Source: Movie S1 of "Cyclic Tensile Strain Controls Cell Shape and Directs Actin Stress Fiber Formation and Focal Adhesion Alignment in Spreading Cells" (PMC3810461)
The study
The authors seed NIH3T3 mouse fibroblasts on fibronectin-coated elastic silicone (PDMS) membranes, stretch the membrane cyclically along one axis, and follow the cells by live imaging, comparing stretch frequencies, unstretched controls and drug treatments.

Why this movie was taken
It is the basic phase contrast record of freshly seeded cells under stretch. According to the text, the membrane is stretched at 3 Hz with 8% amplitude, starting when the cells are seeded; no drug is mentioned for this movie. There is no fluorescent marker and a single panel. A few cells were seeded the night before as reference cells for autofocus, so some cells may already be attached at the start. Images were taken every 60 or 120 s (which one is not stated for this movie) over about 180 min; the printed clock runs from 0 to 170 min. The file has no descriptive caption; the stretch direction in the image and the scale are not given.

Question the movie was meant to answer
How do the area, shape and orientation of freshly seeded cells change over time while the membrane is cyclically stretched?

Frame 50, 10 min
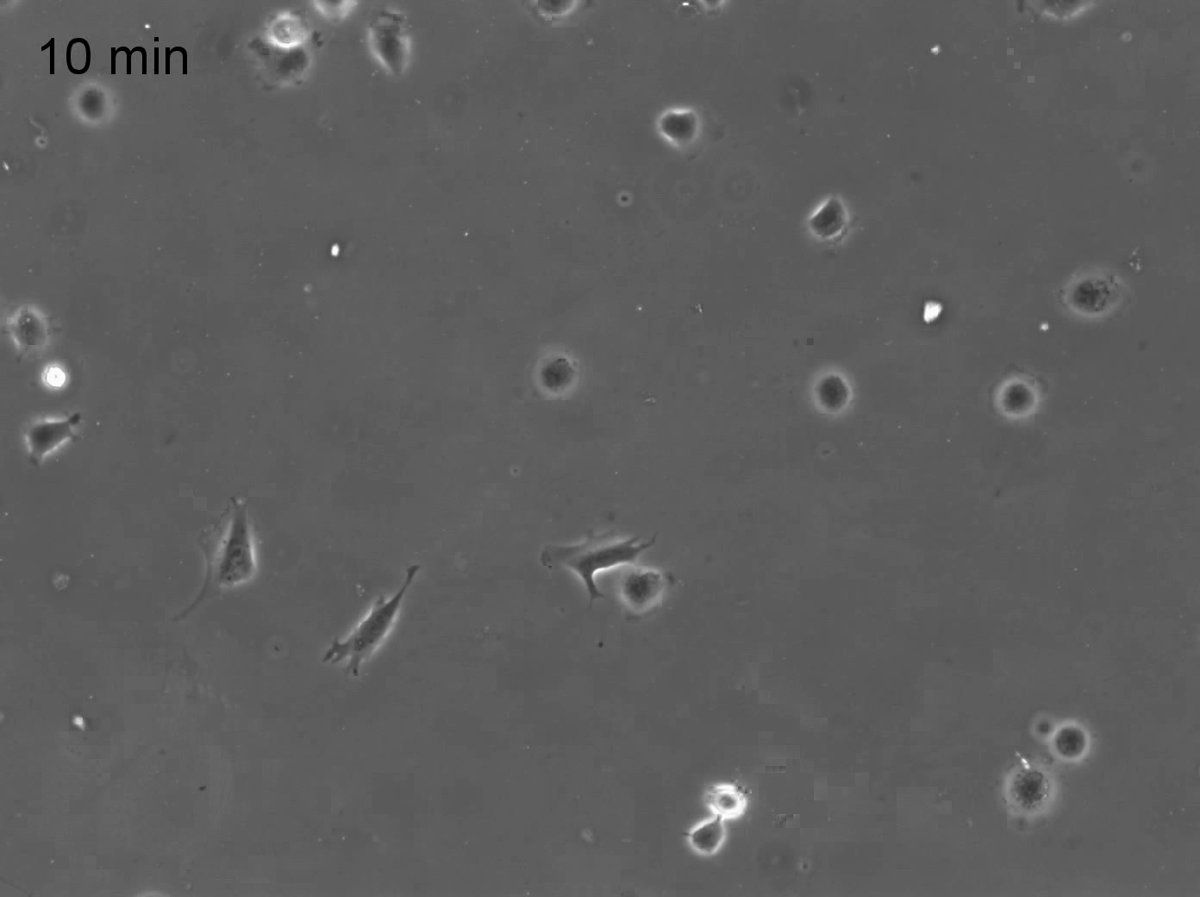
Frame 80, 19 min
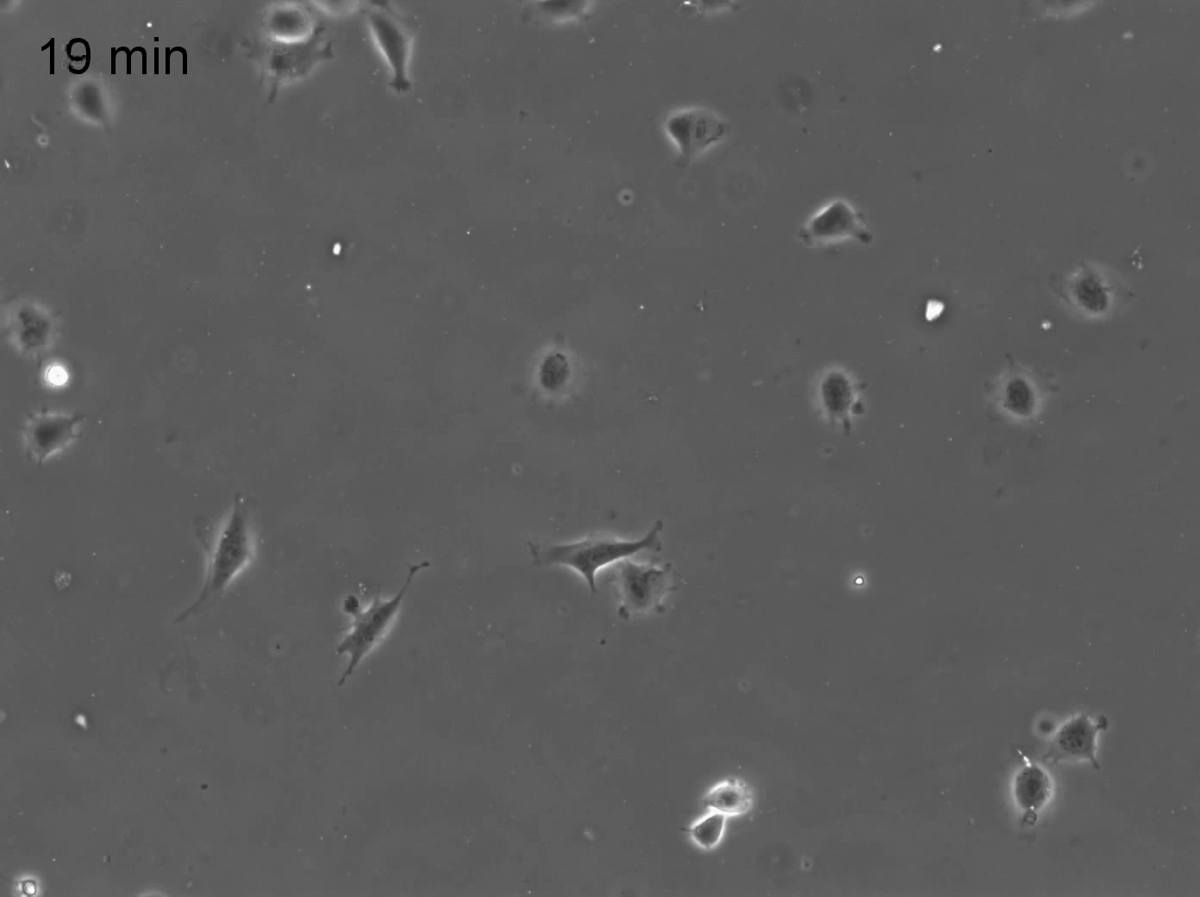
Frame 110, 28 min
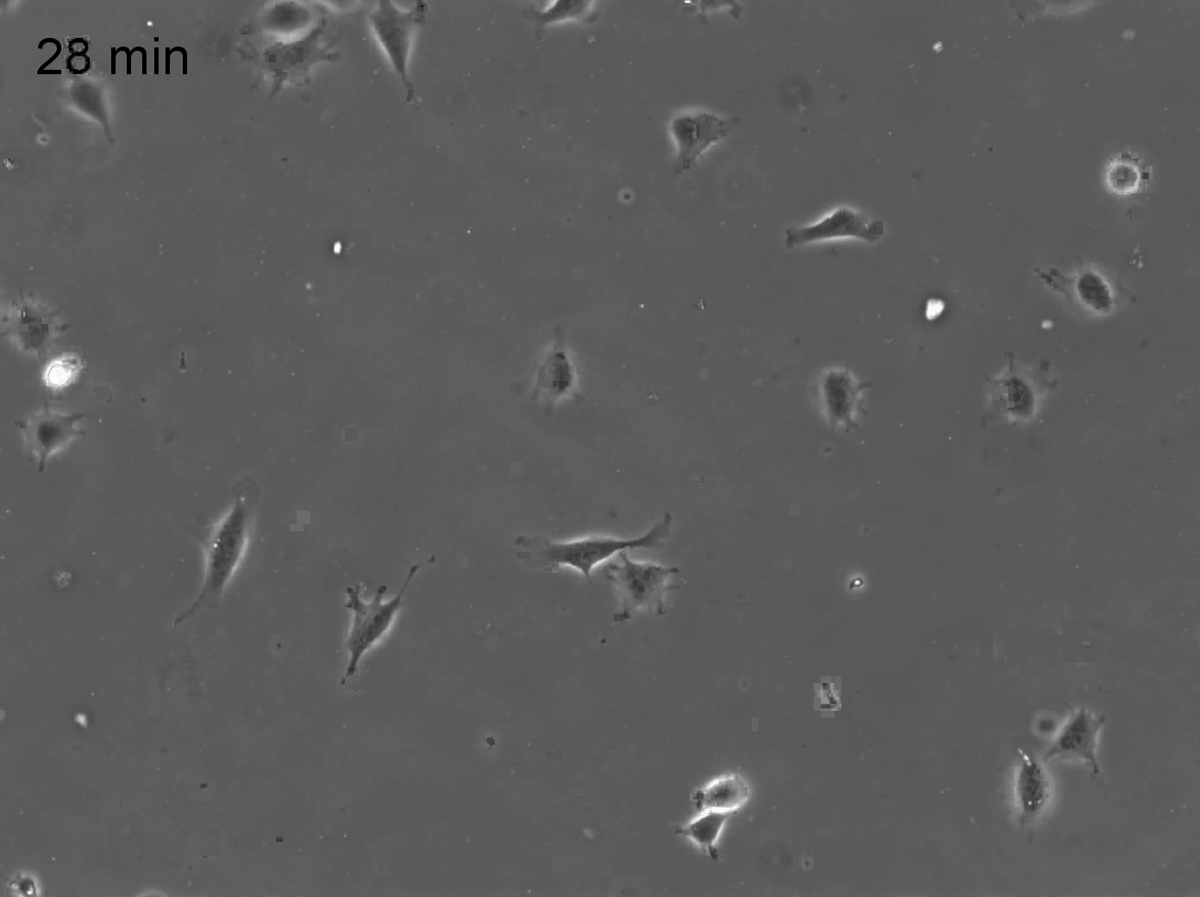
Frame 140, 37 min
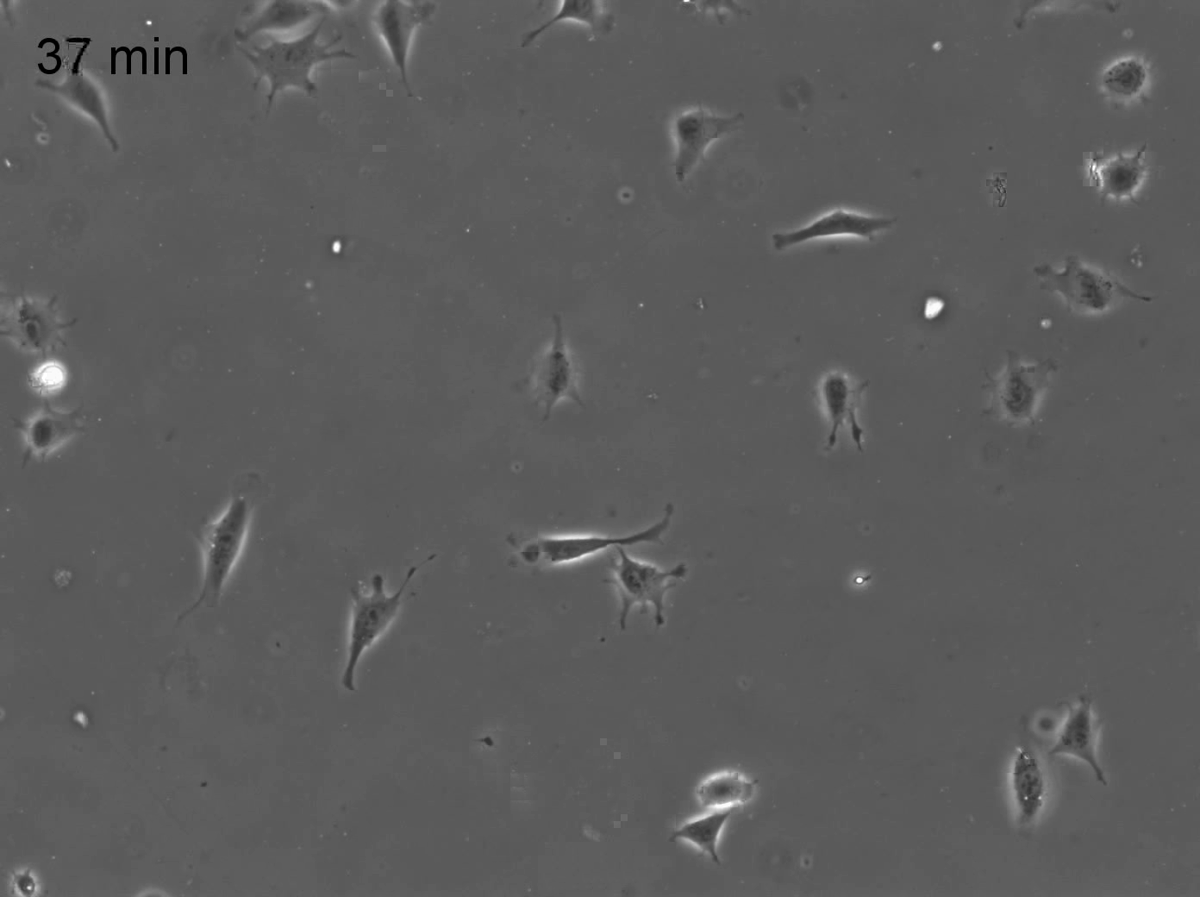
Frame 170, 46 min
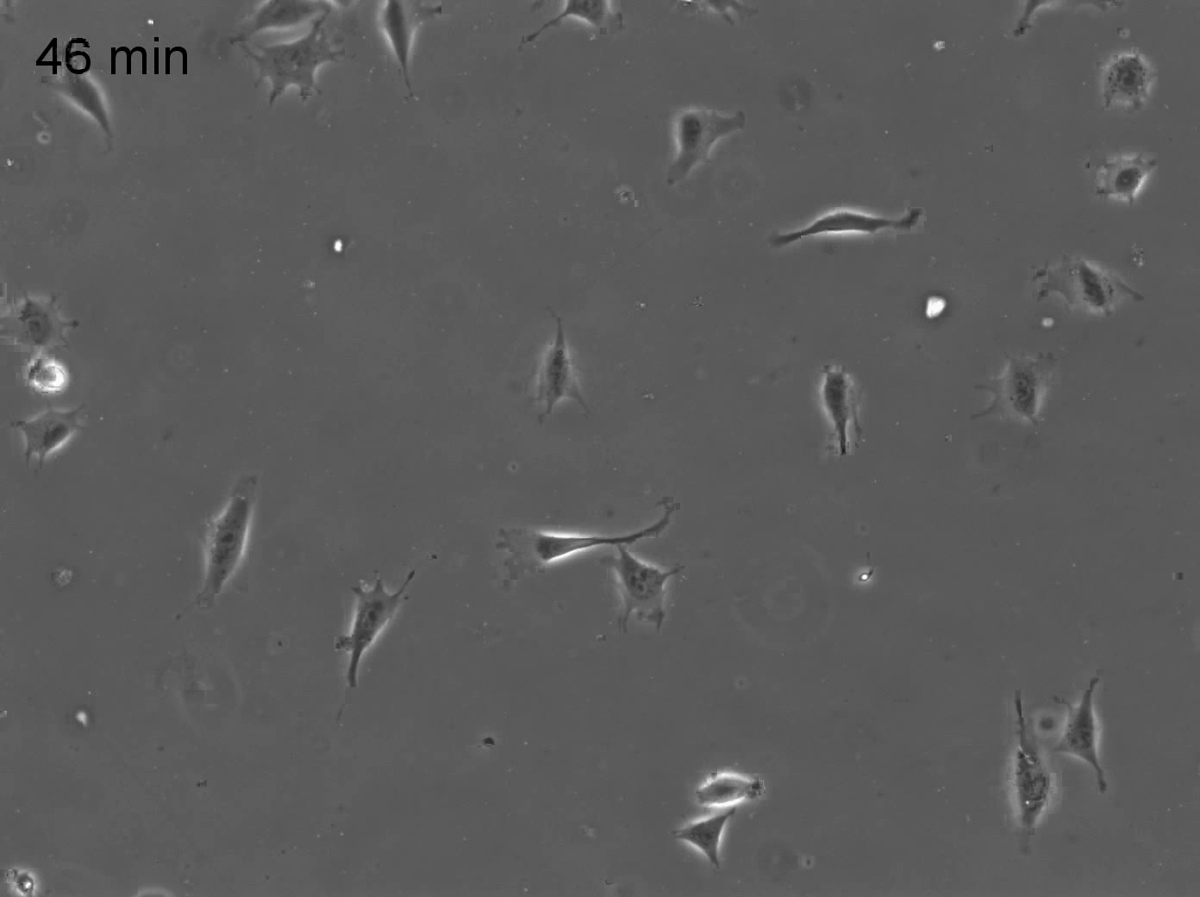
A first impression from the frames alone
Compact bodies become oval across the stretch axis well before long protrusions or field-wide alignment appear. Seen: between about 12 and 24 min these three cells turn from round to oval with long axes standing across the stretch axis, while their margins are still short fringes. The large lower-right cell keeps this oval until about 42 min, then extends poles along the same axis. The field-wide edge bias was detected only at 37-46 min. Inference: the axis may be set in the compact body (cortex, perinuclear actin or nucleus) before adhesions at long poles could select it. This competes with the notes' idea that stretch acts mainly by choosing which poles survive.

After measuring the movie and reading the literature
Oval cell centre under a still round edge
On a rhythmically stretched sheet, the thick centre of some newly landed fibroblasts (3 of the 6 whose edge could be measured, plus one fluorescent cell) became oval across the stretch before the thin edge did, but the bias is not shown beyond the hand-picked cells and one unstretched cell also formed an oval centre.

When a fibroblast lands, a thick body with nucleus and organelles sits inside a thin skirt. The first reader saw three bodies become oval across the stretch before long poles grew.

First, what counts against it. Without those three cells, the other nine newcomers show no significant body bias (p 0.057 to 0.50). The one static fluorescent cell also forms an oval red-channel body (1.4-1.6) under a near-round edge, at about 25-30 degrees in the image. The decisive test, many static cells scored for body and edge, cannot be run on these files.

The three ovals themselves are real. The cell right of centre goes from 1.29 to 1.84 between about 10 and 20 min, the lower-right cell reaches about 1.5, the central one is less steady. A round unspread cell stays at 1.01-1.08 through 24 min. In the first of these the lead over short poles is at most about 5 min. With all 12 newcomers the bias passes a window-corrected test (p 0.017-0.040), but five bodies lie more than 30 degrees off axis at 18-21 min.

Does body precede edge? In 3 of 6 cells with a measurable edge, yes; in one the edge was first; in one only the body qualified, late; in one neither did. The clearest case is the stretched cell of Movie S2: from 10 to 22 min its edge is 1.07-1.10 while its body lengthens to about 1.5-1.8 near perpendicular, and net outer actin still runs parallel. Edge and actin turn at about 26-30 min. That is one cell, and high red thresholds are disturbed by its nucleus.

The early body axis is not binding: several cells turned later and one became a horizontal spindle. The nucleus is unlikely to lead. Adhesions and some perpendicular fibres already exist at that stage, so the data cannot choose between cortex, perinuclear actin and adhesion. Drug examples are mixed by eye: nocodazole agrees, taxol does not, and a blebbistatin body stays round. No cause is tested.

The source paper fitted outer outlines only and reports no orientation before about 20 min; its scheme draws a round inner zone at 20 min. Its example in Fig 1A looks upright-oval inside at 10-18 min, without comment. Nearest other work measures nucleus against cell in spread epithelium. I did not find this order of events reported. It is a lead from few cells.

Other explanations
1. Generic ovalling in arbitrary directions plus choice of agreeable cells: about 40%. For: without the picked three p is 0.057-0.50; S3; 5 of 12 bodies more than 30 deg off axis. Against: S2 repeat; corrected p 0.017-0.040 when all 12 are used.

2. Early side adhesions or a few perpendicular side fibres shape the body: not excluded, about 40% as the mechanism if the effect is real. For: Fig 2B perpendicular fibres rise from about 1 to 3-4 per cell from 10 to 16 min; adhesions all round from 4 min; Fig 4 draws side fibres at 20 min; side-sector actin in S2 is perpendicular, though arcs give the same sign. Against: net annulus actin is parallel then.

3. Nucleus leads: about 5%. Its S2 mask is oblique (about 50 to 20 deg) while the body is near 10 deg, though the early mask is poor. In A549 the nucleus lags or keeps pace.

4. Edge already elongated but invisible in S1: about 20%. For: faint patches at poles. Against: S2 edge is visible and round.

5. Blur or decoding: below 5%; round-cell and debris controls, and 8% stretch gives at most about 1.08.

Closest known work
Nearest: PMC3810461 (source, opened). Same cells and stretch; reports perpendicular elongation of outlines from about 20 min. What is left as new is only the separation of inner body from edge in time: seen in 3 of 6 cells in S1 and 1 cell in S2.
PMC7596055 (opened, first half of the text): spread A549 cells; cell body and nucleus measured separately (time constants 58.7 vs 99.2 min at 5% strain, 10.5 vs 9.5 at 15%); abstract says arcs and dorsal fibres respond within 15 min. Same idea of compartments with own kinetics; differs in cell type, in starting from spread cells, and in not separating thick body from lamella.
PMC8292395 (opened in part): spread NRK cells; outline orientation detectable at 5 min by axial shortening then transverse extension.
PMC4348627 (opened in part): cap fibres avoid strain and the nucleus follows, after 19 h.
PMC6432717 (abstract only): unstretched fibroblasts on isotropic islands go from circular to linear actin.

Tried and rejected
Fixed-depth body threshold: merged poles; replaced by a fraction of each cell's own depth and a sweep. First S3 body mask: notched by the nucleus; redone with filled channels. Texture outline: kept for 6 of 12 cells only. My earlier wording that the early bias is field-wide: withdrawn, since it fails without the picked three cells. 'The body axis decides the final axis': rejected as a rule. Nucleus first: disfavoured. Blur: rejected.

